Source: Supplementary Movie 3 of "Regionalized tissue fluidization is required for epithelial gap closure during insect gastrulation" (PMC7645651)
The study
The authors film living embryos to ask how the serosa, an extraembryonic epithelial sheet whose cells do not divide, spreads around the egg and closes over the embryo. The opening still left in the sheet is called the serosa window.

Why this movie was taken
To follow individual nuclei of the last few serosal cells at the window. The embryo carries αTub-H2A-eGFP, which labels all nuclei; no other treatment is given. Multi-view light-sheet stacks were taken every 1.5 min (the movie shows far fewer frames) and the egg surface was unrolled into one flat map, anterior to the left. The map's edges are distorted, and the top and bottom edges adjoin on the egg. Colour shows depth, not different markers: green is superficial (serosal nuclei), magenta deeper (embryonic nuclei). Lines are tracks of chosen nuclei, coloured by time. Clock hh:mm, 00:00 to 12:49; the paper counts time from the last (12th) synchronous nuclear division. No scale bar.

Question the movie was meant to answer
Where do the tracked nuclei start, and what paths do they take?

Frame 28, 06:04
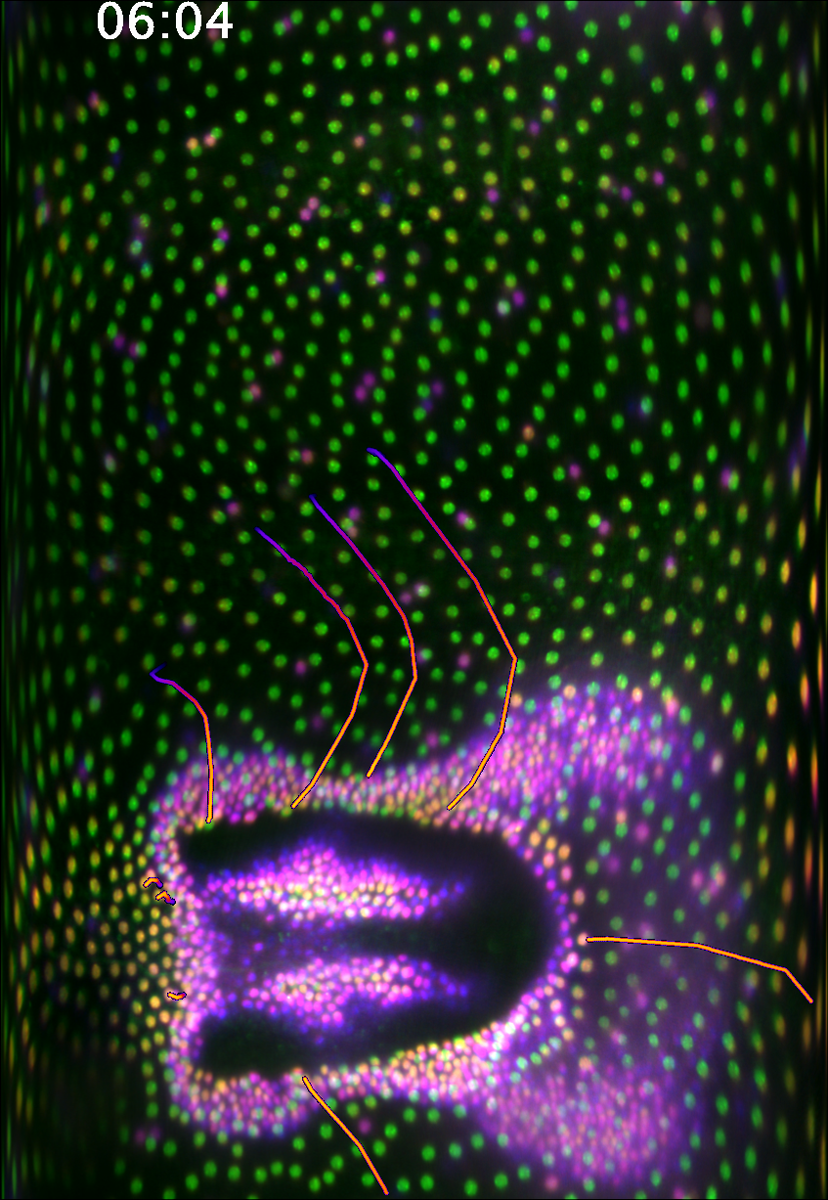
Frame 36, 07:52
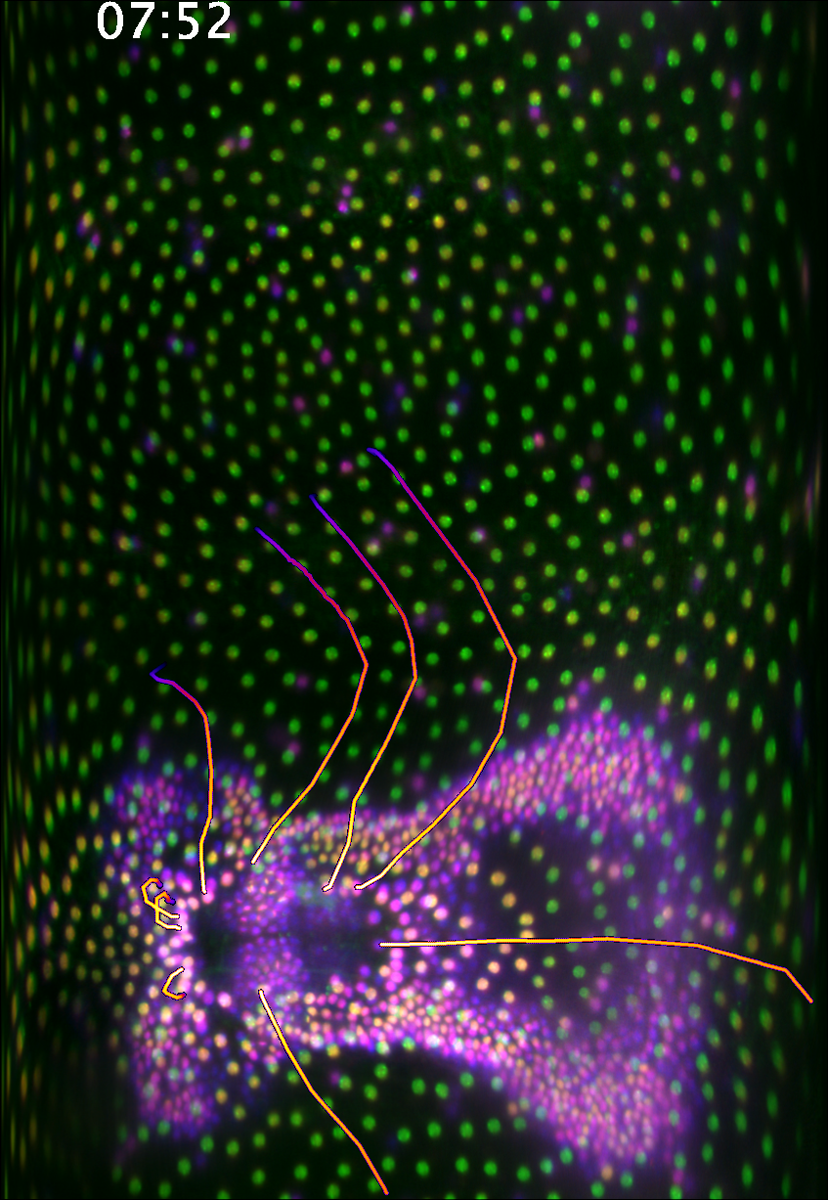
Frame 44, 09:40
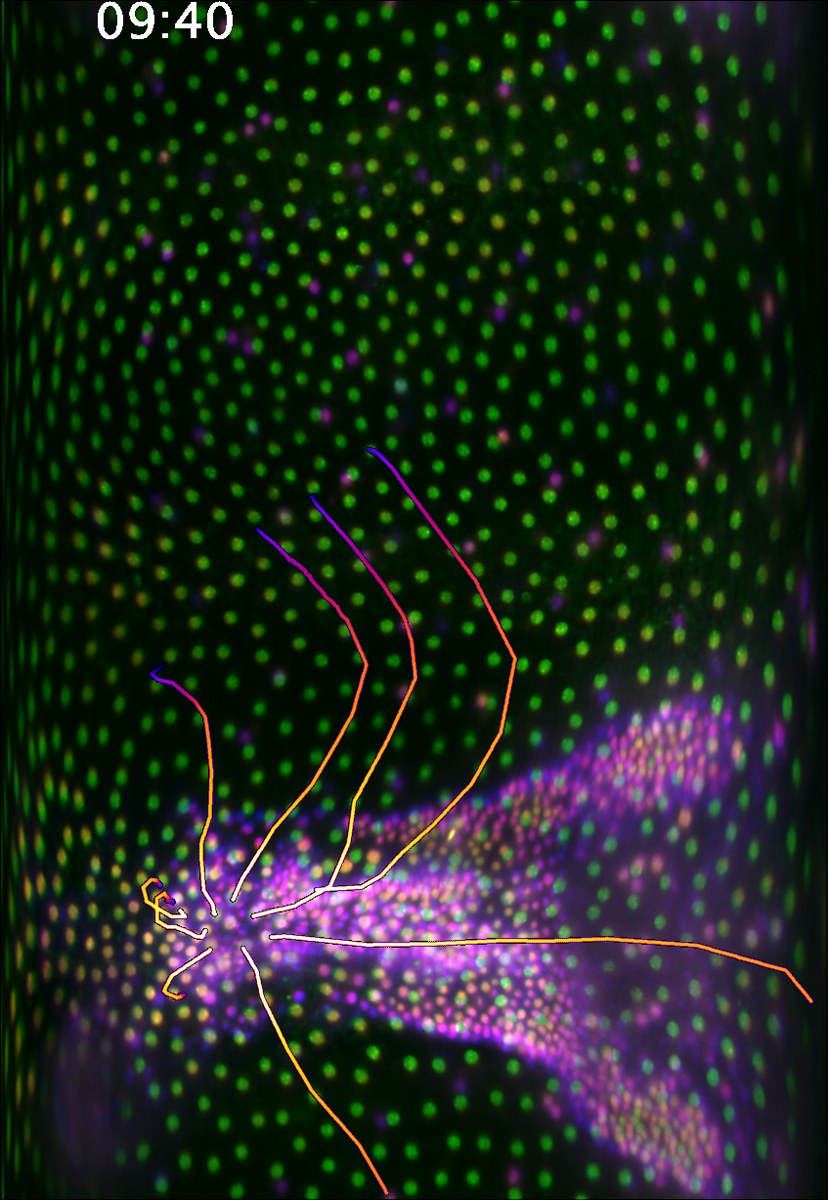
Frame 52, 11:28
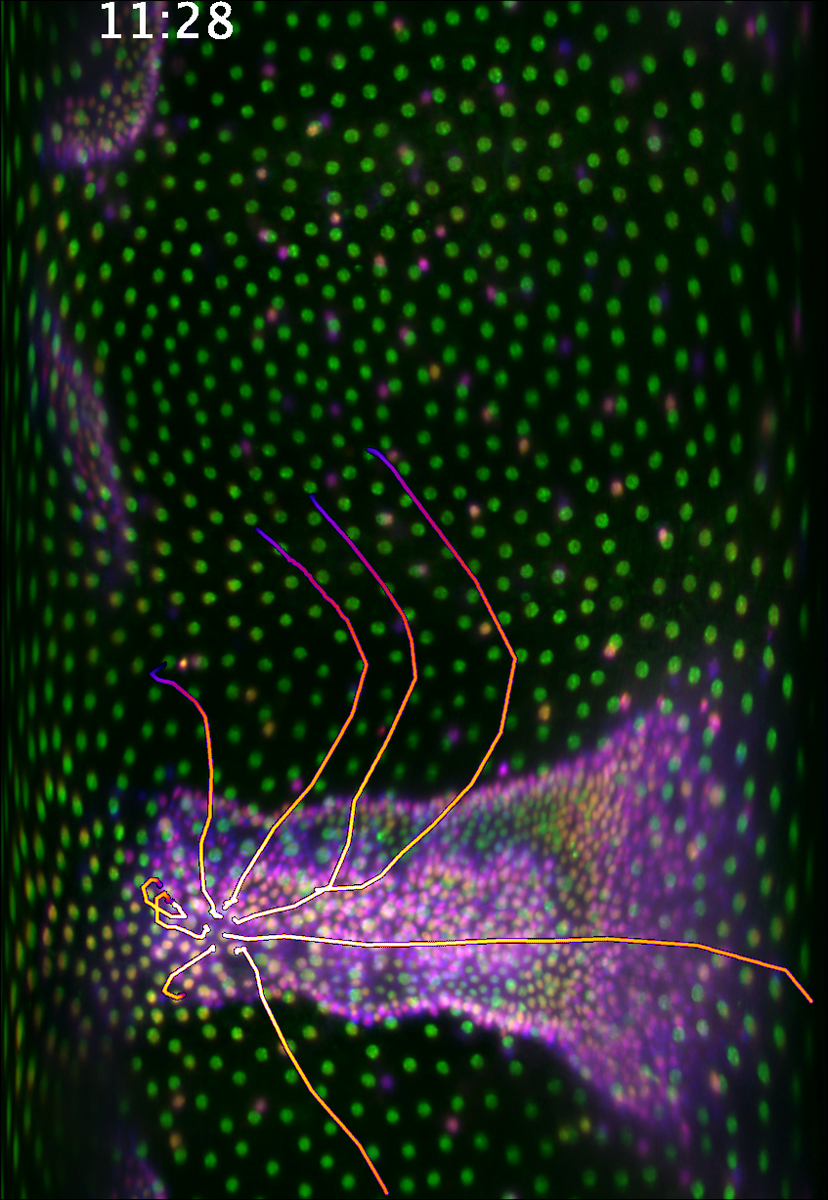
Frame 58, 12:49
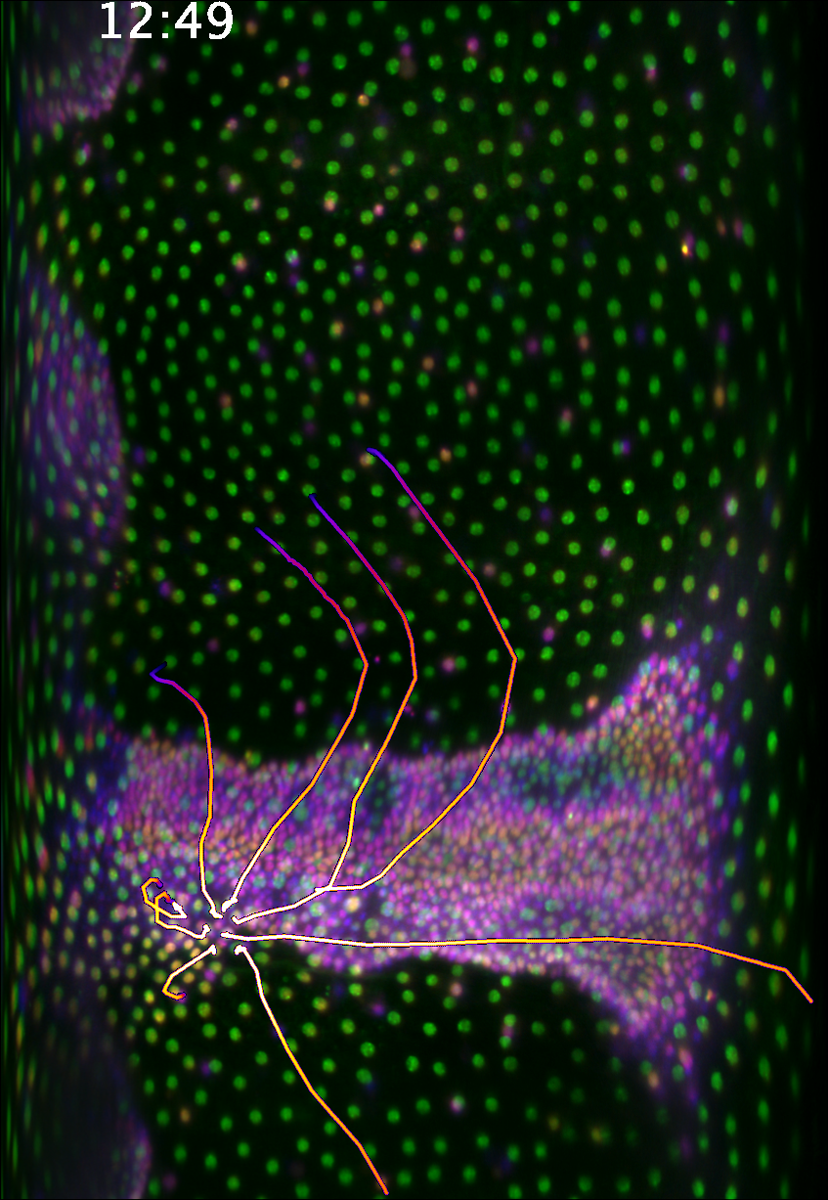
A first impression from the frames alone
One tracked rim-side nucleus stalls and backs away while its neighbours close the window. Seen: three anterior-ventral nuclei start together. Two advance into the closing ring. The third lies just behind the rim at 08:19, stalls by about 08:46 and then drifts back anteriorly. Inference: the rim loses cells as its perimeter shrinks, so neighbours rearrange locally as in a fluid-like tissue. This is one nucleus and no membranes are labelled.

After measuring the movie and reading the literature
One nucleus drops back as the window closes
As the last gap in the beetle's outer embryonic sheet closes, one of nine tracked nuclei stops and slips back along with most of the nuclei beside it, which fits, but does not prove, the paper's account that cells leave the edge one by one.

What could not be tested comes first. The movie labels nuclei only, so it cannot show whether this cell lost contact with the rim, exchanged neighbours, or why it stopped.

The serosa does not divide, and its opening must shrink to a point, so most rim cells have to leave the rim. The first reader saw one tracked anterior nucleus stop and back away. That is real: 1 of 9 tracked nuclei (A1) does so. A1 and A2 start side by side; A3 starts on the opposite flank. From frame 34 to 39 A2 comes from 56 to 22 px from the final meeting point and A3 from 67 to 38, while A1 goes from 56 to 42 and is back at 58 px by frame 50. Seven of 9 tracks end near the meeting point; a posterior-dorsal one also ends short, without a visible reversal. No frame jump explains this.

The backward movement is mostly not A1's own. On the dorsal-anterior side 5 of 6 linked untracked nuclei also move away from the meeting point, and 1 moves toward it. On the ventral side 4 of 4 move outward, by 5 px at most. Opposite movement of the two sides excludes a single global shift. Some neighbours were nearly still even before A1 stopped, so A1 is unusual beside A2 rather than beside all its neighbours.

Was A1 on the rim? It lies in the lip band at frames 34-36, and by 37-40 a deeper nucleus lies between it and the gap. Its colour shift is weak and later reverses. A second-row cell that slowed with its neighbours remains possible.

Movie 4 shows outlined cells leaving the rim. There 1 of 6 measured cells, at the anterior flank, clearly reverses before the gap has closed; the others stall or slip back 6-14 px, mostly at or after closure.

Loss of rim cells is the paper's main result: rim counts in four embryos (Fig. 2b), outlined cells leaving the edge (Fig. 2e,f), myosin-rich edges shortening (Fig. 4h-j), and the text and review file. Fig. 2d shows these same tracks without comment on A1. Related rearrangement behind an actin cable is described in Drosophila wounds (PMC3994776).

Left over are one track listed among the last closing cells that ends outside the final ring, and a local outward movement in one embryo. I judge the finding real, its explanation already in the source paper, and its interest low.

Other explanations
R1. A1 was never a rim cell; a second-row cell slowed with its neighbours. About 28%. For: just behind the rim at 08:19, deeper nuclei ahead; two dorsal neighbours barely advanced in f34-39. Against: in the lip band beside A2 at f34-36. Membranes would decide.

R2. The drift back is active retreat by this cell. About 5%. Against: 5 of 6 dorsal-anterior neighbours also move away.

R3. Map drift or registration as the cause. About 3%. Against: A2 and A3 advance in the same frames, and dorsal and ventral sides move opposite ways (4 of 4 ventral, though small). Smooth local map distortion or embryo movement below could still add a few px.

R4. Track switch at f39-40. About 5%. For: manual track, nucleus partly hidden. Against: smooth 1-2 px steps, and a nucleus surrounds the line end at f40-42.

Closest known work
PMC7645651 (source; text passages, Figs 2 and 4, supplement text opened), the nearest: same tissue, stage and embryo; reports eviction of rim cells with outlines, counts and myosin. Left over: only this one nucleus's reversal and the shared outward movement.

PMC3994776 (passages opened): Drosophila wound; junctions behind an actin cable shrink and cells intercalate. Different tissue; no cell drifting back in the passages read.

PMC11274815 (passages opened): Tribolium serosal window closes with a cable; no single-cell eviction in the passages read.

PMC6047830 (passages opened): mentions a cable at window closure; tracks presumptive amnion after closure.

PMC13404738 (abstract only, not opened): gap closure and fluidization in mouse monolayers.

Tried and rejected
Global drift: rejected, sides move oppositely. Spliced or repeated frames: none. Colour as depth: weak, non-monotonic. Automatic count of nuclei ahead of A1: misses a visible nucleus before f40, not used as a negative. My first draft gave the ventral movement too narrowly and called the stall private to A1; both are corrected. Rim-cell count: not possible without membranes. Movie 10 (Tc-zen1 RNAi) as negative control: no cell tracked, not claimed. Movie 4 colour masks jitter by several px, so only the salmon reversal (35 px) is relied on.

